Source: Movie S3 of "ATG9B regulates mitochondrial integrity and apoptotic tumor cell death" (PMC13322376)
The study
The authors ask where ATG9B, a transmembrane lipid scramblase of the autophagy machinery, is found in human lung and liver cancer cell lines, which normally make very little of it, and what it does there. They express tagged ATG9B and use microscopy and biochemical tests.

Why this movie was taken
It follows living cells over many hours as they express the tagged protein. The cells are H1299 human lung carcinoma cells, transfected with GFP-ATG9B (green) and Hsp60-mCherry (red, a mitochondrial marker). Expression levels can differ between cells. It is a single-panel, two-colour confocal (Airyscan) time-lapse with a 63x objective. Imaging began 9 h after transfection, with one frame every 10 min stated; the printed clock runs from 1372 to 2398 min, so this 51-frame file averages about 20 min per frame. Whether the clock counts from transfection or from the start of imaging is not stated. Scale bar 10 µm.

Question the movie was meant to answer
Where is GFP-ATG9B relative to the mitochondria over time, and do the mitochondria or the cells change?

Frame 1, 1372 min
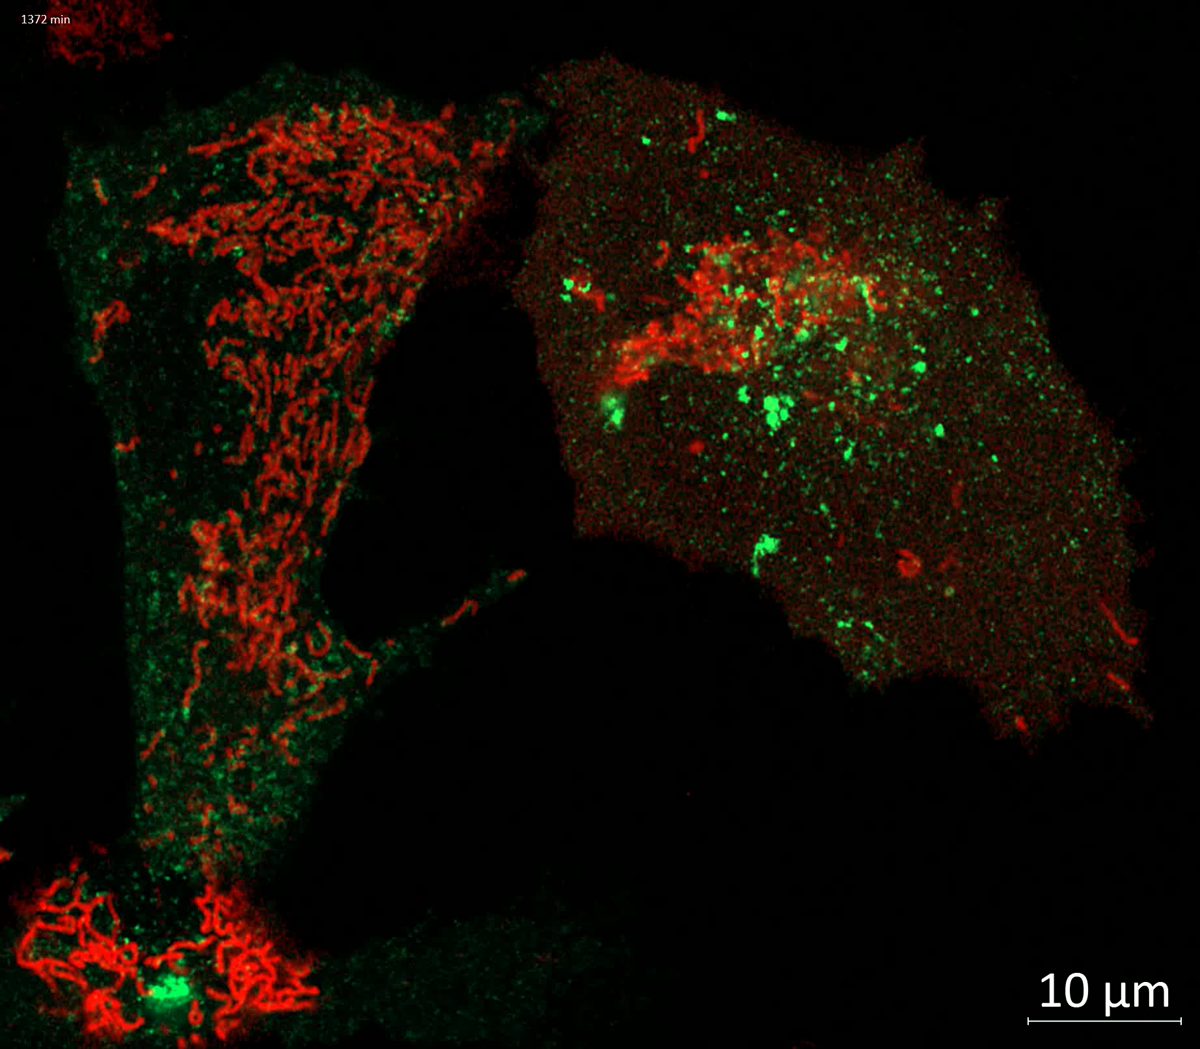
These H1299 lung carcinoma cells, which normally make very little ATG9B, are now making a tagged version of it, so the movie asks where it goes and what happens to the mitochondria. ATG9 proteins are known to travel on small vesicles between the Golgi, endosomes and sites of autophagosome formation. There they scramble lipids between the two leaflets, letting the membrane grow as ATG2 delivers lipid. Hsp60, a chaperone imported into the mitochondrial matrix, marks the mitochondria.

The cells start in different states. The elongated cell holds a little GFP-ATG9B as fine, dispersed puncta, probably vesicles, and its mitochondria form separate, well-spread tubules. The small cell below it keeps long tubules around a compact GFP-ATG9B cluster, perhaps Golgi or recycling membranes. The broad cell carries many brighter puncta and clumps, some touching mitochondria but many lying apart from them. Its mitochondria are mostly gathered into one dense central mass, leaving a few stragglers at the periphery, and a Hsp60-mCherry haze fills the cell, suggesting reporter that was never imported or has leaked out.

More ATG9B thus accompanies clustered mitochondria in this cell, but one frame cannot establish cause: Hsp60-mCherry overload or prior stress could also explain it. Nor does contact at this resolution prove that ATG9B sits in mitochondrial membranes.

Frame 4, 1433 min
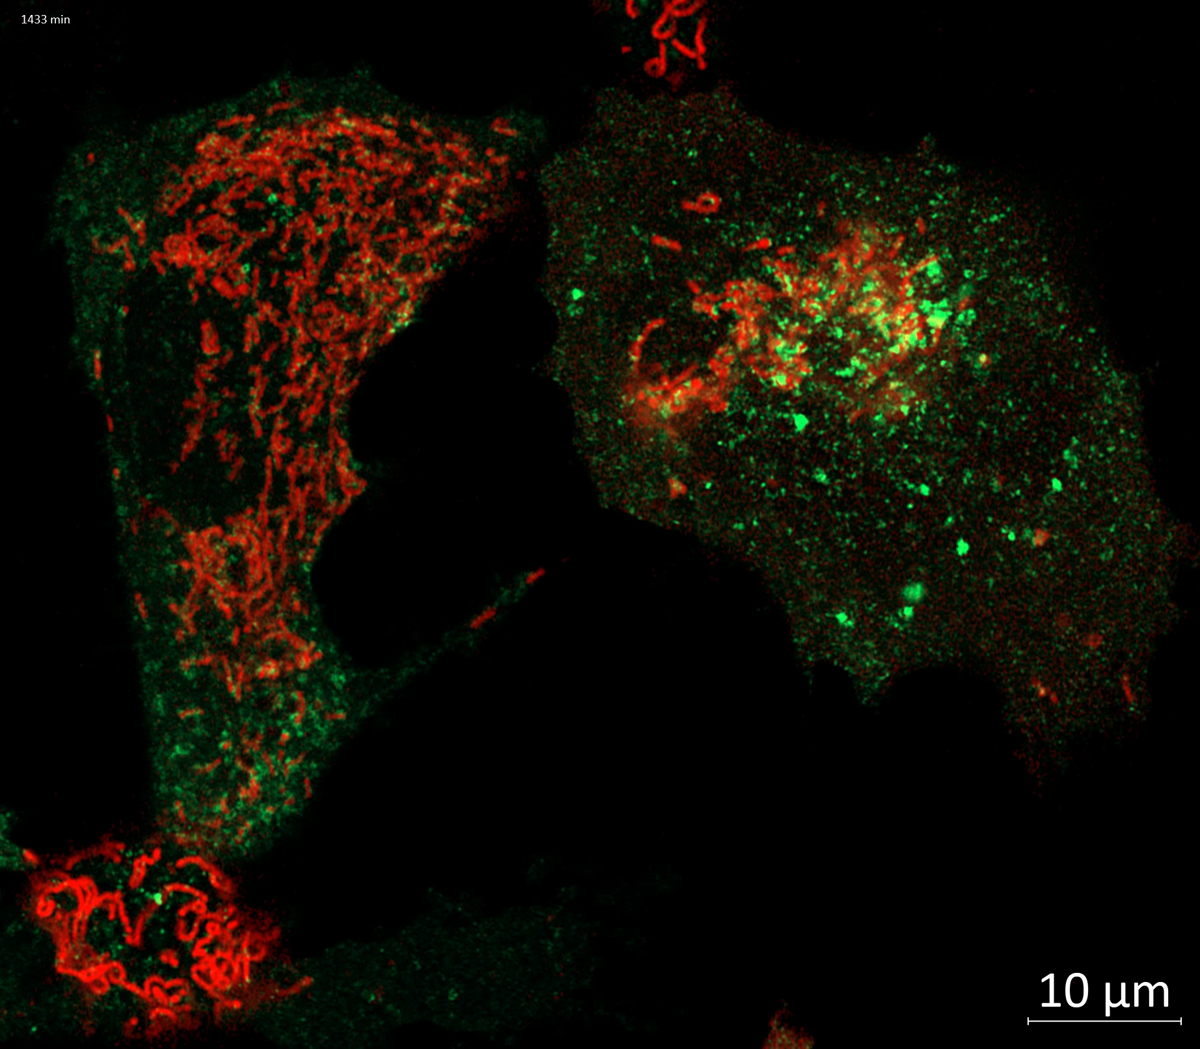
In the broad cell, GFP-ATG9B compartments are concentrating in the same central region as the mitochondria. The first large clumps outside the mass break up or move away within 20 min, and bright puncta collect among the clustered mitochondria and along one flank; bright ATG9B area there more than doubles by 1433 min, while clumps outside decline only slightly. Inward transport on microtubules, probably by dynein, could gather both organelles, and newly made protein may add to the gain, so ATG9B need not be entering mitochondrial membranes. The short tubules and ring-shaped mitochondrion outside the mass carry little ATG9B, which fits crowding better than uniform recruitment.

This cell is also clearing its diffuse Hsp60-mCherry, which drops by about 40% in an hour while its mitochondria and the neighbour's stay as bright. Bleaching is therefore unlikely; import may be catching up, or unimported protein may be degraded. Fine ATG9B puncta stand out more across the cytoplasm mainly because this haze fades, since ATG9B there barely changes.

The mitochondrial mass is not simply collapsing further: it loosens into distinguishable tubules around a gap.

The elongated cell keeps tubular mitochondria. In the small cell the compact ATG9B cluster is gone by the next time point while its tubules rearrange, so my Golgi suggestion is weaker, though the cluster may have left the focal plane.

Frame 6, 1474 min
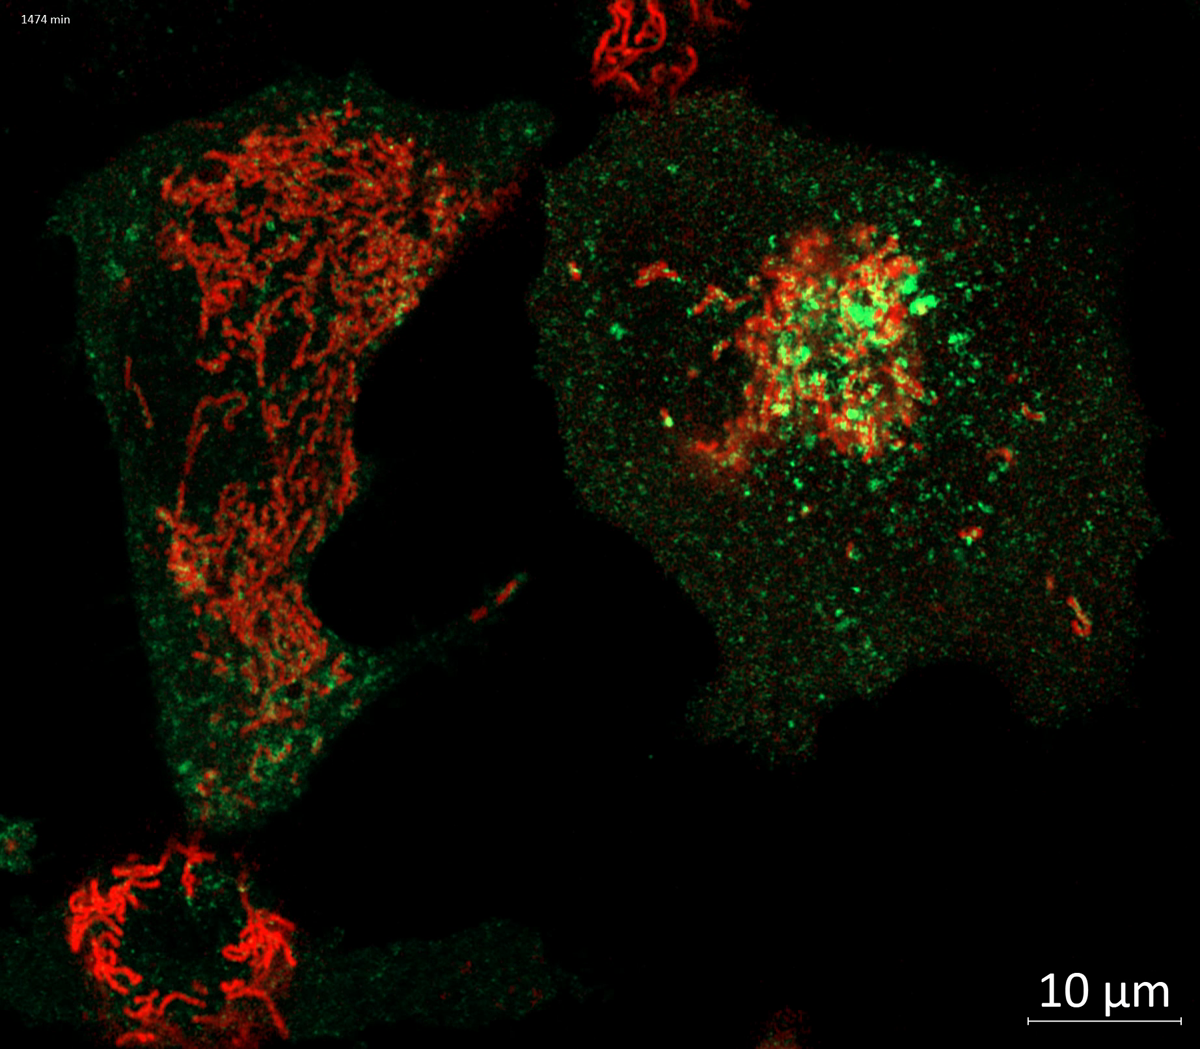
The broad cell is drawing its mitochondria and GFP-ATG9B compartments into one shared, intermingled cluster. At 1453 min several large peripheral clumps remain and the mitochondria still form separate lobes. By 1474 min most of those clumps are gone, and the lobes have merged into a rounder, more compact mass with larger ATG9B patches between the tubules, so the earlier loosening was temporary. Patches may grow as vesicles meet, tether or fuse there. Motor-driven gathering remains plausible, but clumps could also have left the focal plane. The diffuse Hsp60-mCherry keeps fading, to about 40% of its starting level.

ATG9B also now lines or caps a few isolated mitochondria outside the mass. This weakens my argument that crowding alone explains the overlap and suggests local contact or recruitment, although many ATG9B puncta remain free of mitochondria. The cell still remodels its edges, so it is not visibly dying.

The elongated cell keeps its tubular network with dimmer ATG9B. In the small cell, long tubules rearrange into a ring around a mitochondria-free centre, possibly the nucleus, though a shift in focal plane could contribute.

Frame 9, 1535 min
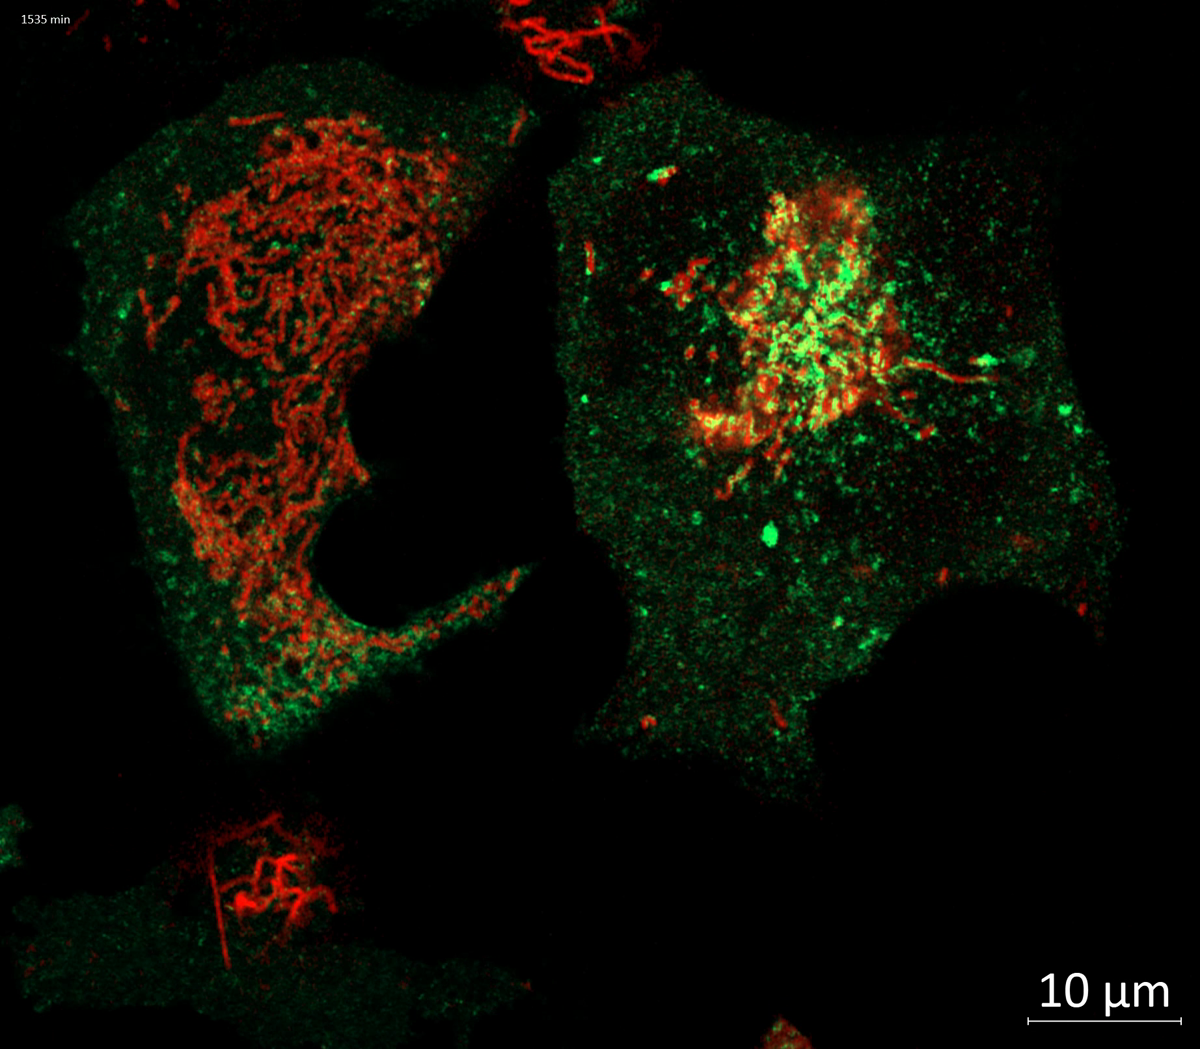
The elongated cell is moving mitochondria into the slender process it extends toward the broad cell. The process starts with only a few mitochondria near its tip; by 1514 min short tubules lie along it, and by 1535 min they form a nearly continuous file. Kinesin-driven transport on microtubules is a plausible cause. Meanwhile its trailing corner draws in, and short mitochondria mingle with denser ATG9B puncta there. Retraction could crowd both together; the rest of the network remains tubular.

In the broad cell, the mitochondria stay clustered, and ATG9B spreads from a few large patches into a finer mesh threaded among them. Bright ATG9B in the cluster still covers about a third more area than at 1474 min, and it follows the mitochondria more closely, so material keeps joining as the patches spread out. Over the same period diffuse Hsp60-mCherry falls to about a quarter of its first level, so the cell has largely cleared or imported it. By 1535 min a thin tubule reaches out from the mass, with an ATG9B spot near its far end, so clustering has not stopped outward extension.

The small cell's ring is gone by 1514 min and a tangle occupies the area by 1535 min. Cell movement or a changing focal plane makes my nuclear interpretation uncertain.

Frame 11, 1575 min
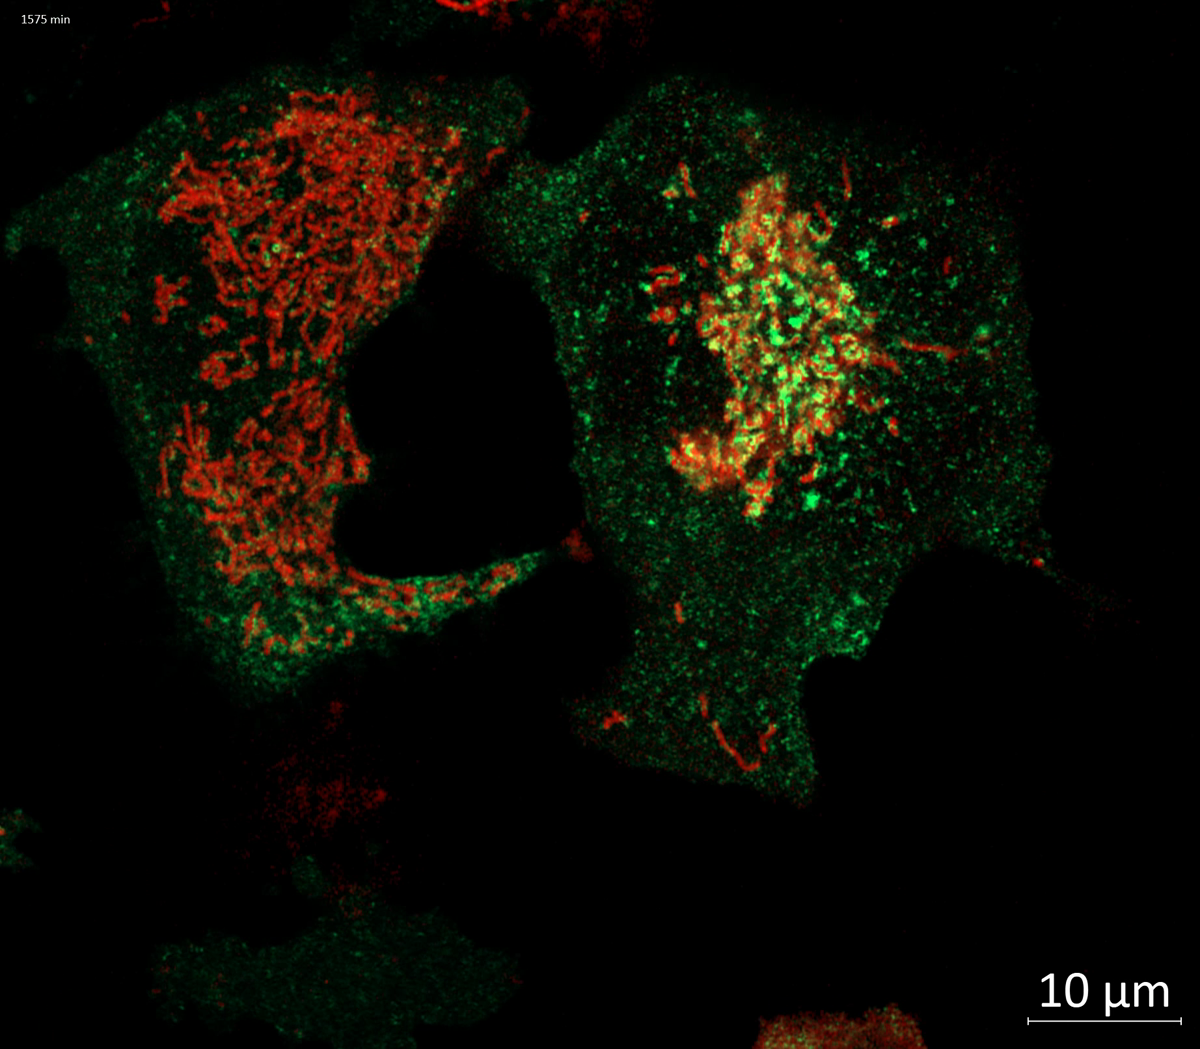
The broad cell is shifting toward its elongated neighbour while its mitochondria stay gathered. Its far side spreads outward by 1555 min but withdraws by 1575 min, leaving a thin trailing strand. Meanwhile a new ATG9B-speckled lobe pushes out and reaches the neighbour. This probably reflects actin-driven protrusion with rear contraction, and shows the cell is still motile.

Its mitochondrial cluster lengthens and now resolves into short rods and rings, with GFP-ATG9B tightly interleaved around and between them. Fission could produce these shapes, but so could curled tubules or a shifted focal plane. A long, curved mitochondrion in the cell's tail carries little ATG9B, so the close association remains selective or local rather than cell-wide.

In the elongated cell, the process thickens, and its near-continuous file of mitochondria separates into short pieces among more ATG9B puncta, while the trailing corner keeps drawing in. The main network is still largely tubular. The small cell fades to haze by 1555 min, most likely by leaving the focal plane.

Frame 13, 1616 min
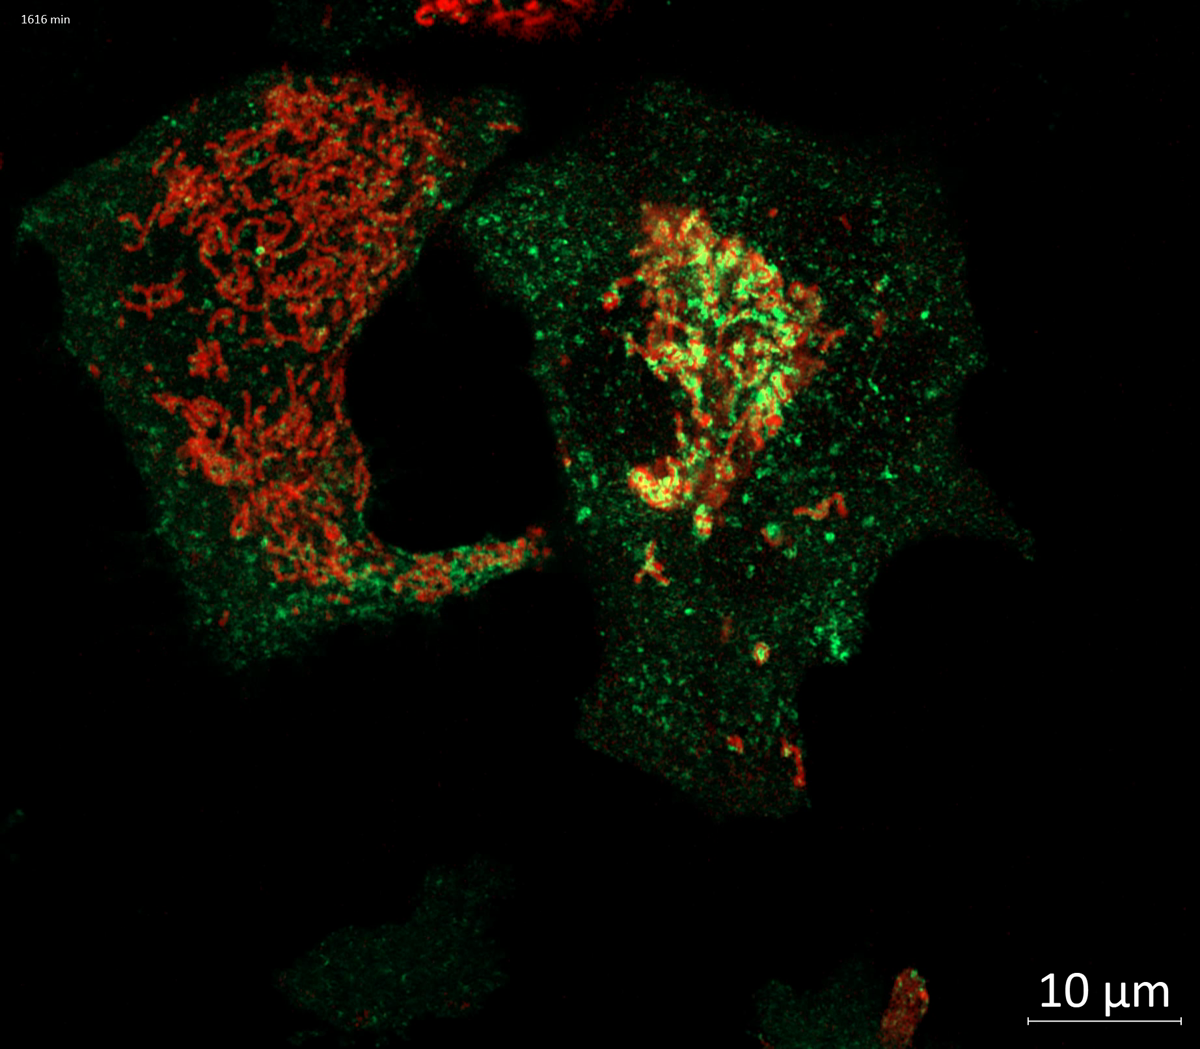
The broad cell is carrying its mitochondrial cluster with it toward the elongated neighbour. By 1616 min its far edge has drawn in, leaving a pointed spur. The lobe facing the neighbour narrows, then spreads again, filling with brighter GFP-ATG9B puncta but no mitochondria. ATG9B vesicles can therefore disperse and travel independently of mitochondria.

Within the cluster, ATG9B turns from patches into strands and outlines following the tubules, strongest in the lobe at the cluster's lower end. Such contour-following favours extensive contact or tethering over crowding alone, though resolution still cannot show whether ATG9B enters the outer membrane. At 1596 min a long tubule hooks out of the cluster. By 1616 min it is gone and short, bent pieces lie nearby, so it may have divided, retracted or left focus. A small ring farther out carries ATG9B, perhaps a contact or early mitophagy, but no degradation is visible.

The elongated cell packs short mitochondria up to its process tip while its main network stays tubular, with little ATG9B along it.

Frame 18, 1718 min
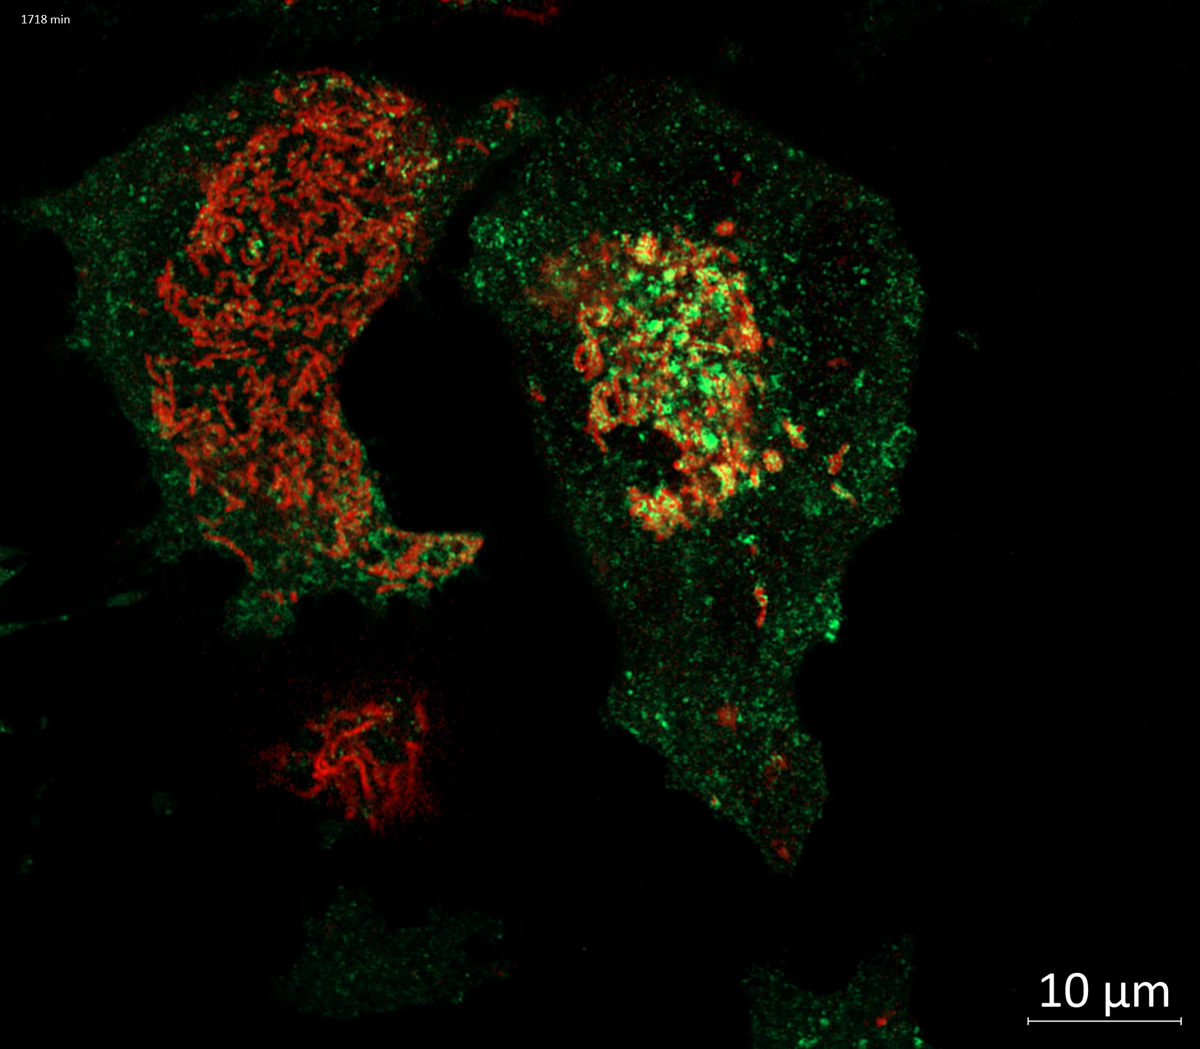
The broad cell is reorganising its shared cluster: ATG9B's tubule-following strands give way to bright patches, most prominent inside the cluster, while short mitochondria remain conspicuous around its edge. The largest patch, at 1677 min, breaks into several by 1718 min. ATG9B membranes therefore seem to gather and disperse between mitochondria. Their fine overlap with mitochondria dips only slightly and recovers by 1718 min, so close contacts largely persist through the patchy phase. The cluster keeps its elongated outline, and its side gap narrows; tubule movement, fission or a focal shift could contribute. The cell's far edge repeatedly protrudes and withdraws while the tail tapers, so it is still motile.

The elongated cell reverses its extension: its process withdraws roughly 4 µm, opening a gap from the neighbour, and the mitochondria crowd with ATG9B near its blunt tip. The rest of its network stays tubular.

Long, largely ATG9B-poor mitochondria appear below it by 1677 min. They probably belong to the small cell returning to focus, suggesting its earlier fading was not mitochondrial loss.

